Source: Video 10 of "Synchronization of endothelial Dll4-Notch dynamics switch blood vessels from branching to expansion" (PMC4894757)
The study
The authors follow expression of the Notch ligand Dll4 in mouse endothelial cells, in culture and in vivo, at normal and raised levels of the growth factor Vegf or of Dll4, and compare it with how vessels sprout.

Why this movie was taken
It is an additional example of the normal Vegf condition (50 ng/ml). Vascular sprouts grow from a mouse embryonic stem cell-derived embryoid body in collagen I gel. The cells (3Dll4-dVenus) carry one extra Dll4 copy linked to dVenus, a destabilised yellow fluorescent protein (half-life about 15 min) reporting Dll4 expression. Colours are a heatmap of dVenus intensity, apparently dark blue/purple low to yellow/white high. Confocal z-stacks, stated as one every 30 min; printed clock 0 to about 11 h 32 min; scale bar 20 µm. Grey spheres are 10 µm tracking spots added in software to measure sprout volumes, not cells; the coloured lines are probably their tracks. The overlay is absent from the first frame; the sequence may replay (unsure).

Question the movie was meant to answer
How does Dll4 reporter signal in neighbouring parts of a sprout vary over time, and how does the sprout tip move?

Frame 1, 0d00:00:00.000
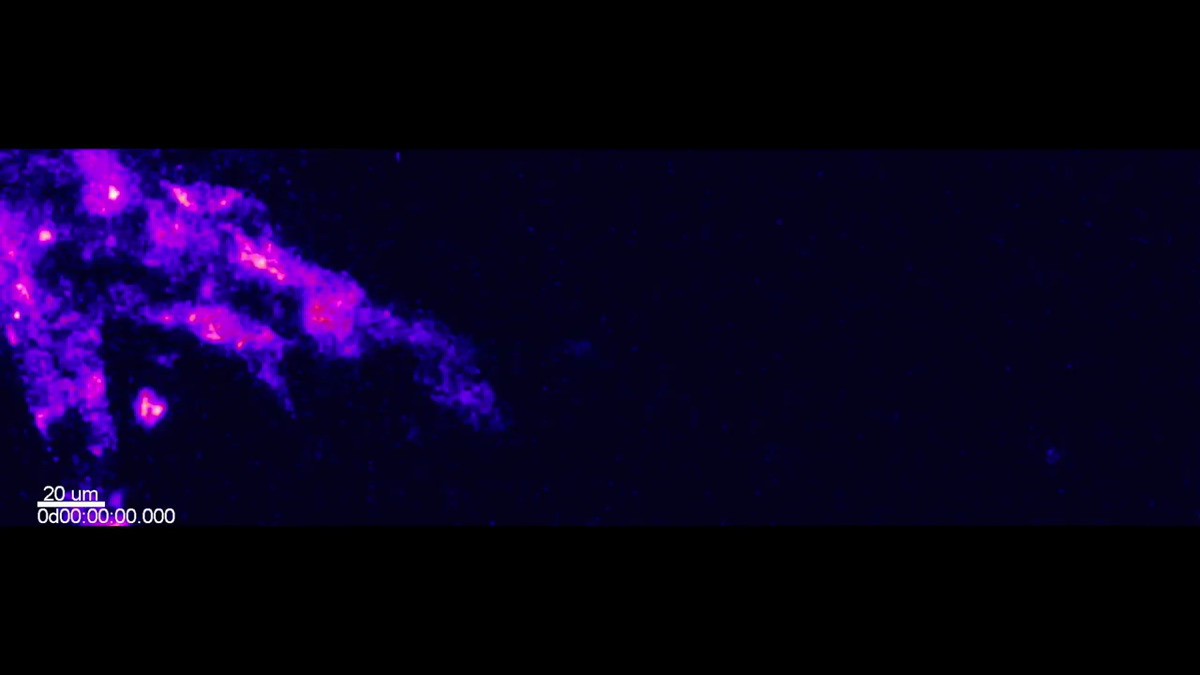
Endothelial cells are leaving the embryoid body, which lies toward the cell-rich side of the field, and invading the surrounding collagen I as multicellular sprouts. In other work, Vegf acting through Vegfr2 raises Dll4; Dll4 on one cell activates Notch in its neighbour, which lowers that neighbour's Vegf sensitivity and its own Dll4. This lateral inhibition helps separate migratory tip cells from trailing stalk cells, although cells can later exchange positions. Because dVenus is lost within tens of minutes, its level follows recent Dll4 expression rather than accumulated history, so the movie can test whether neighbours hold fixed Dll4 states or fluctuate out of step at normal Vegf.

At time zero the sprouts are already established. The longest reaches well beyond the others into apparently cell-free gel, narrowing toward its tip, and a shorter branch runs beside it. Dll4 reporter is already uneven: it is stronger in a thick region roughly 60 µm behind the leading end and in the body of the shorter branch, while the foremost part is dim. So high Dll4 does not simply mark the front here, though a thin tip would also look fainter. Without marked cell borders, I cannot assign these patches to single cells, and one frame cannot show whether they fluctuate.

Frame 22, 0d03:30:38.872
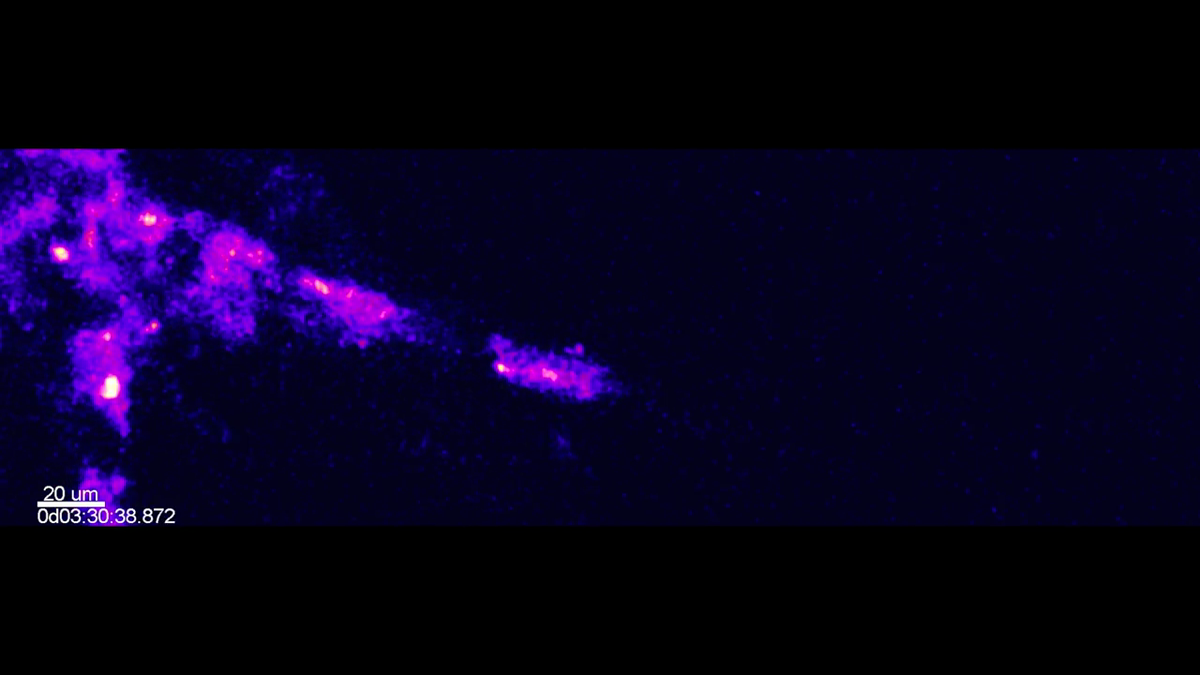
The sprout renews its front: a Dll4-bright part of the follower takes over the lead from the dim tip. The tip forks within the first half hour into two dim prongs. Behind them the bright follower opens by 1 h into two parallel limbs around a dimmer centre, and by 2 h these lie one behind the other, the front one reaching along the fading prongs. By 2 h 30 the file has broken there: a compact, Dll4-positive segment about 40 µm long leads, the other half stays behind, and roughly 12 µm of dim gap separates them. Over the whole interval the tip gains about 35 µm, about 10 µm/h.

The sliding of the front limb past the prongs suggests a rear cell overtaking the tip cell, an event known from other sprouting assays (PMC4654812). Unmarked borders leave another reading open: the original tip cell could have raised Dll4 as it chose one path. The dim gap could be a thin stretched cell or low Dll4, so it does not show detachment. Nearer the body, the shorter branch, which touches the follower's lower limb at 30 min to 1 h, loses its distinct outline, probably retracting or merging. These changes argue against a fixed Dll4 pattern, but do not yet show neighbours alternating.

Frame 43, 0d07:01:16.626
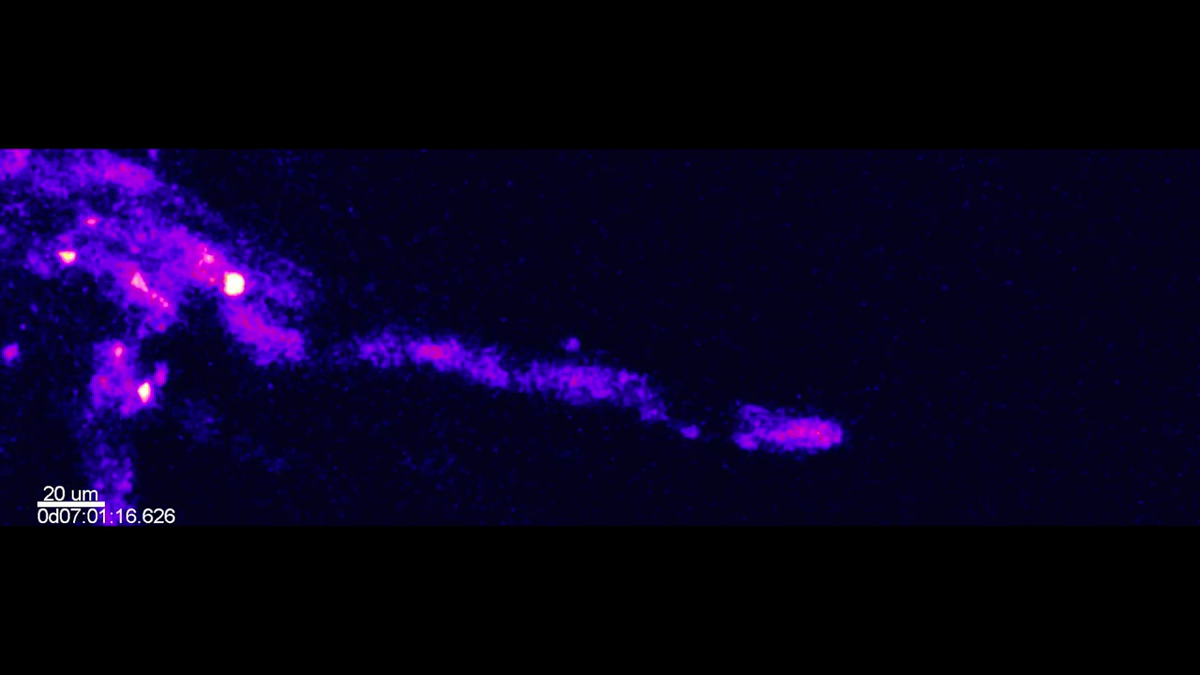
The leading segment moves by stretching and then shortening, with the followers closing up behind it. Its front gains about 40 µm by 4 h 30 while its rear lags, so it lengthens from roughly 40 to 60 µm. The front then slows to about 11 µm/h as the rear catches up, leaving a compact segment of about 30 µm: probably protrusion and adhesion, then actomyosin-driven rear retraction. Dll4 reporter looks weaker during stretching and more concentrated after compaction, which thickness can explain. Its sum over the whole segment, however, falls by roughly a quarter and does not recover as the segment compacts, so some real decline in the leader's Dll4 is possible.

Behind it, the bright follower's upper limb withdraws or dims after 5 h, while a lower limb, initially weaker, feeds a faint strand that extends forward and brightens by 7 h. The gap to the leader first widens to about 30 µm, then narrows to about 20 µm. Opposite changes in these limbs fit asynchronous Dll4 dynamics, although rearrangement could mimic switching.

One spot near the sprout base brightens from 4 h and becomes compact and round. It may be a high-Dll4 cell, but a dying or autofluorescent cell is equally possible.

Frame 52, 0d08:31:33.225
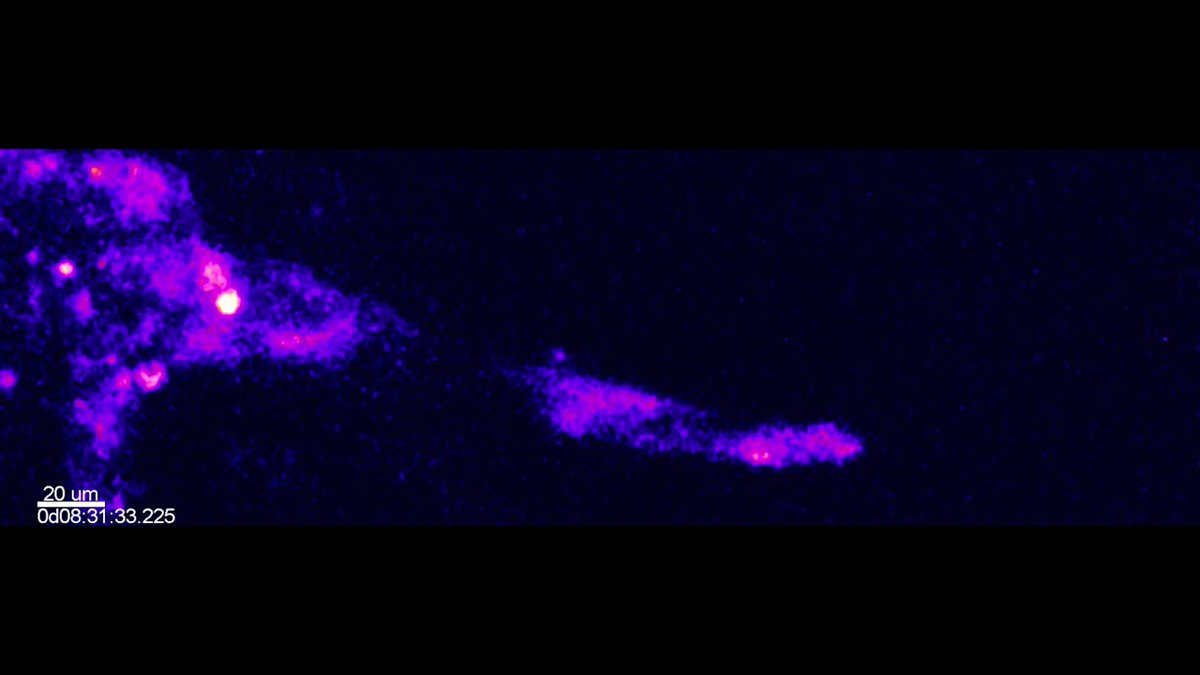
The follower now closes up on a nearly stationary leader. The leading segment holds its position for about an hour and gains only about 5 µm, all in the last half hour. Meanwhile the follower's rear moves forward about 50 µm, against a small spot beside it that hardly moves, while its front gains much less. Its two brighter stretches merge and the segment shortens from roughly 100 to 50 µm, thickening at the back, probably through actomyosin-driven rear retraction. By the end its front meets the leader, so the earlier gap was probably a thin or dim link.

The sprout base advances about 15 µm, but the dark stretch behind the follower widens. That could be a stretched, dim cell or true separation; the reporter alone cannot tell.

Dll4 reporter in the leader dips slightly at 7 h 31, then rises, with a new focus at its rear near the junction. The follower shows no clear opposite change, so alternation is unsupported here. The compact round spot at the base stays bright despite the reporter's rapid turnover, implying continued production or non-reporter fluorescence.

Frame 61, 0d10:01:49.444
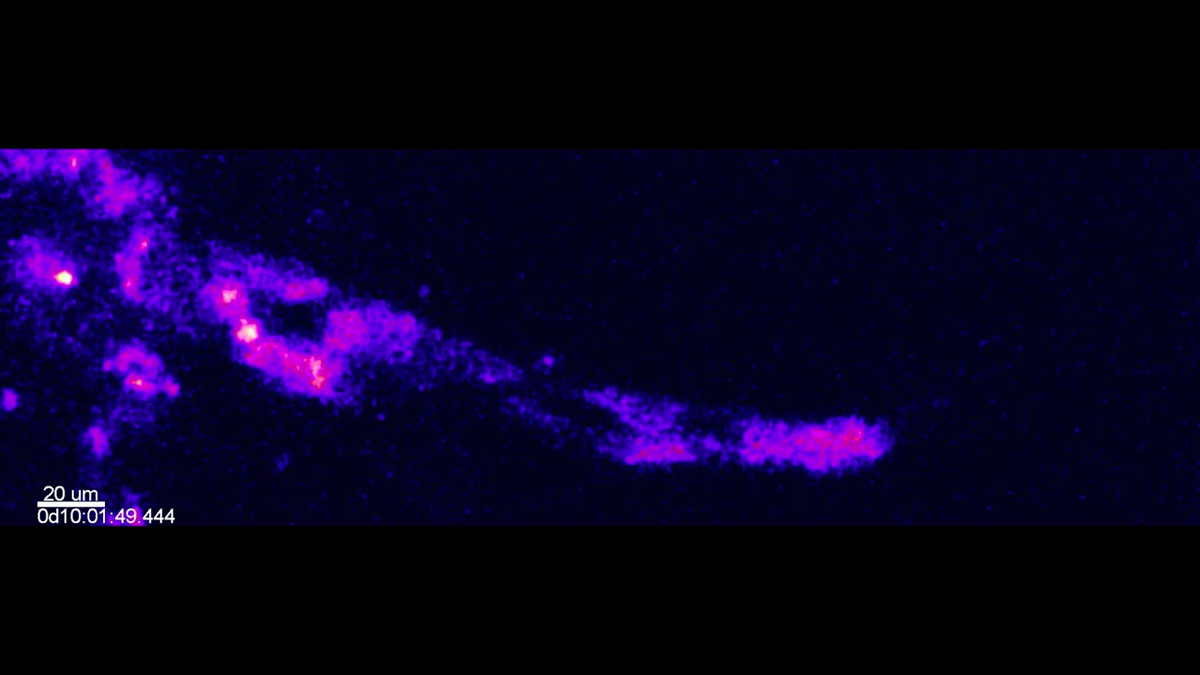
The sprout base now reaches out and closes the gap to the advance group. Until 9 h its front is nearly still; it then extends about 35 µm in an hour as a thin, Dll4-low strand, meeting a faint strand behind the follower by 10 h. This supports a continuous sprout, but cannot tell a previously dim link brightening from new protrusion.

The leader gains only about 10 µm, half of it in the last half hour. The follower draws in until it merges almost seamlessly with the leader at 9 h; by 9 h 31 a dark opening appears between them and then widens, leaving the follower as two dimmer limbs while the leader holds its reporter level. This fits Dll4 diverging between neighbours, although thinning of the follower could also dim it.

At the base, Dll4-positive cells come to surround a dark space about 15 µm across, possibly a forming lumen, a Dll4-low cell or a collagen gap. The round spot moves forward with them and dims, making stable autofluorescence less likely; declining Dll4 or a dying cell remains possible.

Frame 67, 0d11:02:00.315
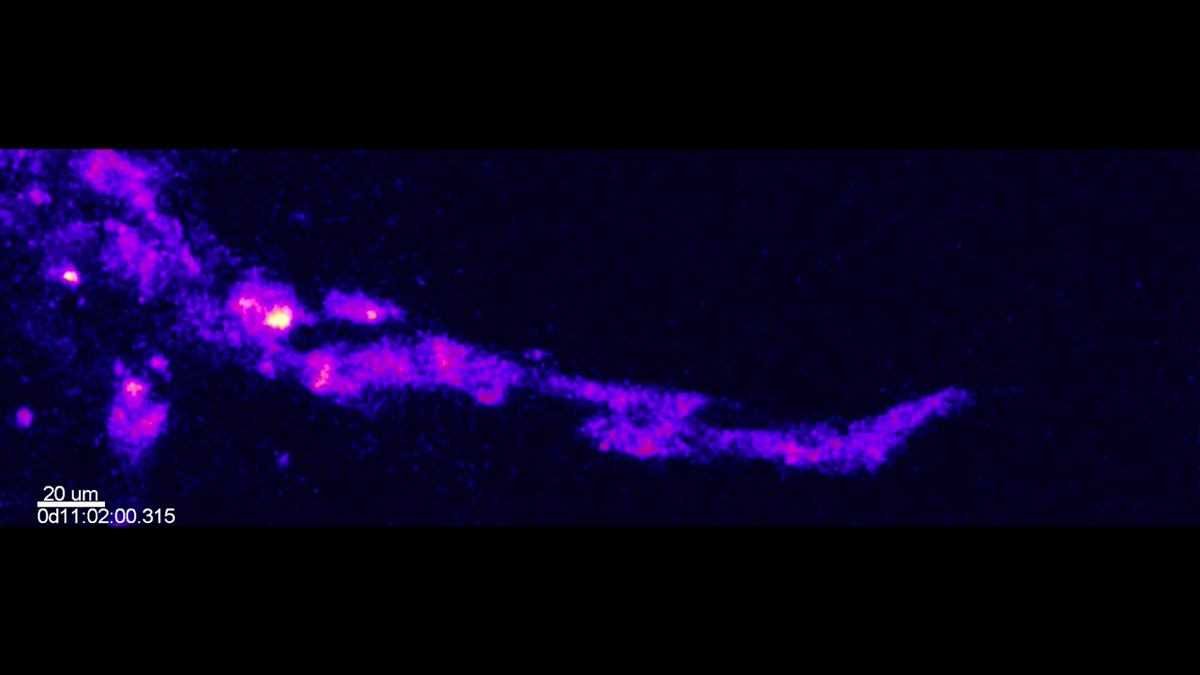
The leading segment has begun another stretch. After slow progress, its tip gains about 25 µm in an hour, tapering and angling along a faint strand that was already ahead of it at 10 h. Its rear barely moves, so it lengthens from about 45 to 75 µm, probably by protrusion and adhesion ahead of rear retraction. Dll4 reporter weakens, especially toward the front. Thinning could explain this, so advance does not demonstrate higher tip Dll4.

The follower's two limbs draw together into one body, and its upper strand strengthens where it meets the base. The base also advances, its main segment extending about 30 µm toward the follower, supporting a continuous sprout.

The dark space at the base breaks open as its upper border separates from the rest, arguing against a stable enclosed lumen. The bright spot moves forward about 10 µm and brightens again within a rounded cell or cluster. The earlier dimming was therefore not a lasting decline; renewed Dll4 or shape change could explain it.

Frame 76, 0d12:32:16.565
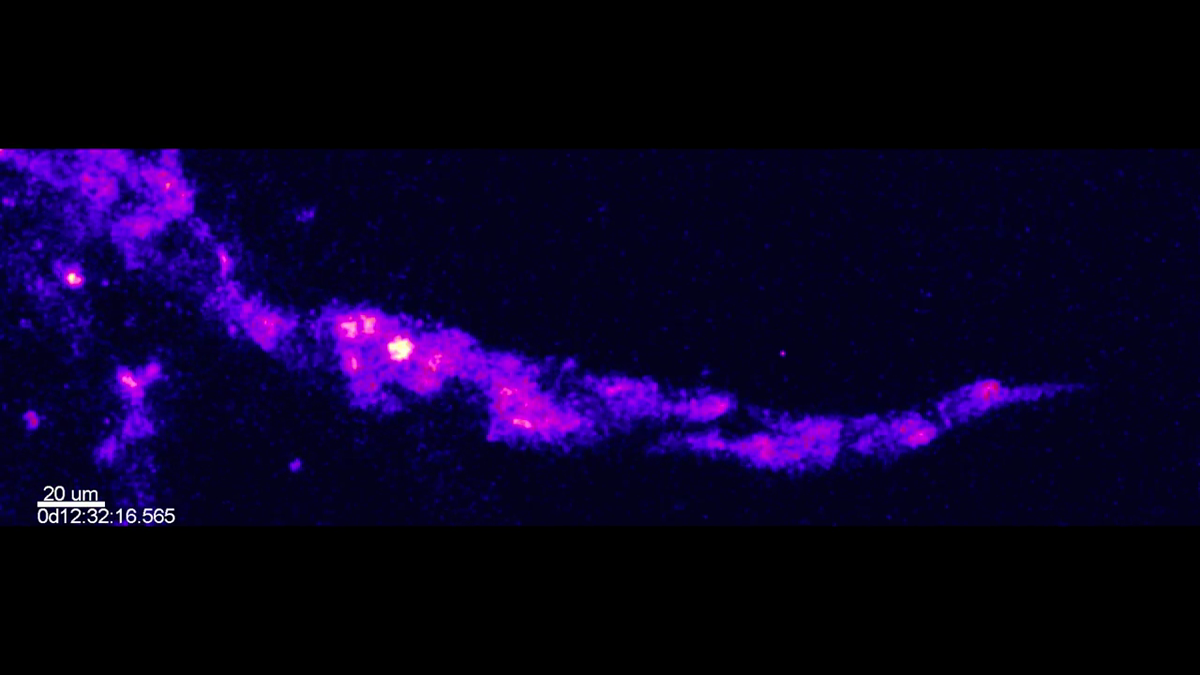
The rear of the sprout catches up, so reporter-positive cells now form a nearly continuous file. The rear of the base group draws forward about 30 µm, probably using the path already opened through the collagen, and leaves a dim neck behind it toward the embryoid body. Within the group the bright round signal moves separately: it gains about 37 µm, some 24 µm of it in the first half hour while neighbouring foci barely shift. The strand linking base and follower, which I took as support for continuity, vanishes at 11 h 32; by 12 h the base and follower adjoin again through broader contact. Reporter gaps are therefore a poor guide to cell attachment.

The follower splits into two parallel limbs by 12 h, then the lower limb's rear draws forward. The tip gains about 10 µm, pauses, then extends about 20 µm as a fine process, probably a new protrusion.

Dll4 reporter strengthens where the base meets the follower, and a new focus appears behind the tip process; the leader becomes patchy. These local changes fit fluctuating Dll4, but compaction could contribute. The round signal stays within the base tissue, so it is probably cell-associated, but its jump past its neighbours could also be a second cell brightening.

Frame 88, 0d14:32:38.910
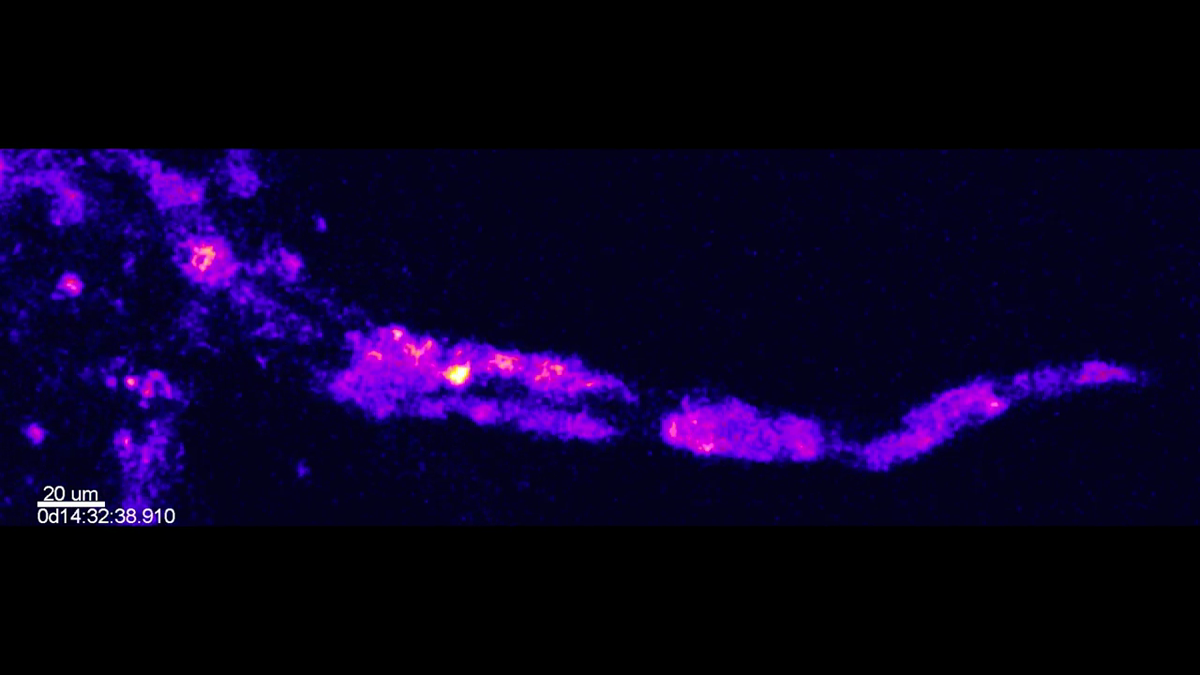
The sprout draws out into three units again: base, follower and leader. By 13 h 32 a dark opening separates the base from the follower's Dll4-rich rear. The follower then gathers into a compact segment about 50 µm long, probably by rear retraction, joined to the leader only by a faint, thin link. The gap may still hide dim cell contacts. The tip gains about 20 µm, then stalls in the last half hour, while its fine process thickens and carries more reporter, consistent with cytoplasm filling it.

The follower's rear focus brightens at 13 h and 13 h 32, is still bright at 14 h, and fades within the last half hour. About two dVenus half-lives fit into that time, so a short Dll4 pulse could do this. But the follower as a whole keeps its reporter level, so cytoplasm spreading out of a thick rear would look the same. The base extends two parallel limbs, and the upper becomes Dll4-richer than the lower; this fits neighbour divergence without proving alternation.

Reporter fades in the neck toward the embryoid body, where a rounded cell or cluster brightens from 14 h around a dark centre. It could be a new recruit, a dividing cell or a dying one.

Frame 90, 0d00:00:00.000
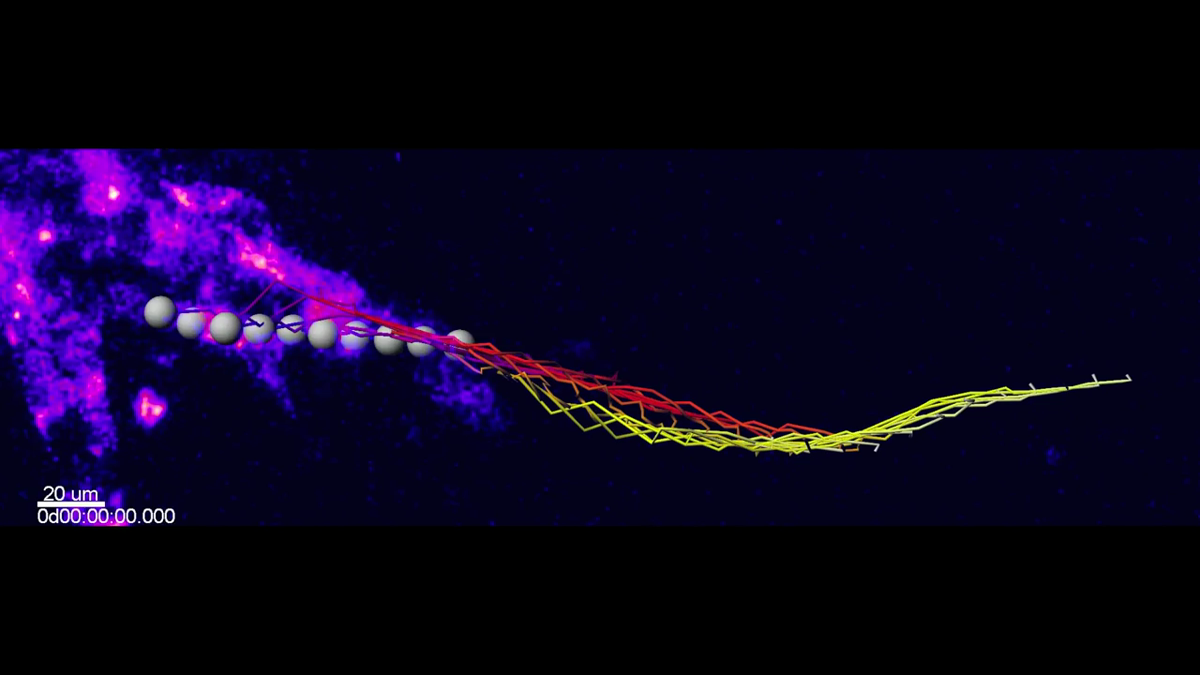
No new growth happens here: the sprout holds its final state, then the recording restarts at time zero with tracking added. Start and end together show a net tip advance of roughly 190-200 µm in 14.5 h, about 13 µm/h on average, which the earlier stalls and surges show was far from steady.

The ten spheres form an even file, about 10 µm apart, over the front 90 µm or so of the sprout. They therefore most likely mark set distances behind the tip rather than cells, and their converging tracks show where the sprout's axis ran, not that trailing cells reuse the leader's path. The tracks spread about 10 µm apart midway; sample drift or a shift of the sprout could produce this as well as the two limbs seen there.

The embryoid body carries much more extensive Dll4 reporter at the start than at the end, roughly twice as much on the display scale, while the advancing sprout stays reporter-rich. Uniform bleaching therefore explains this poorly; local Dll4 decline or cells leaving are both possible.

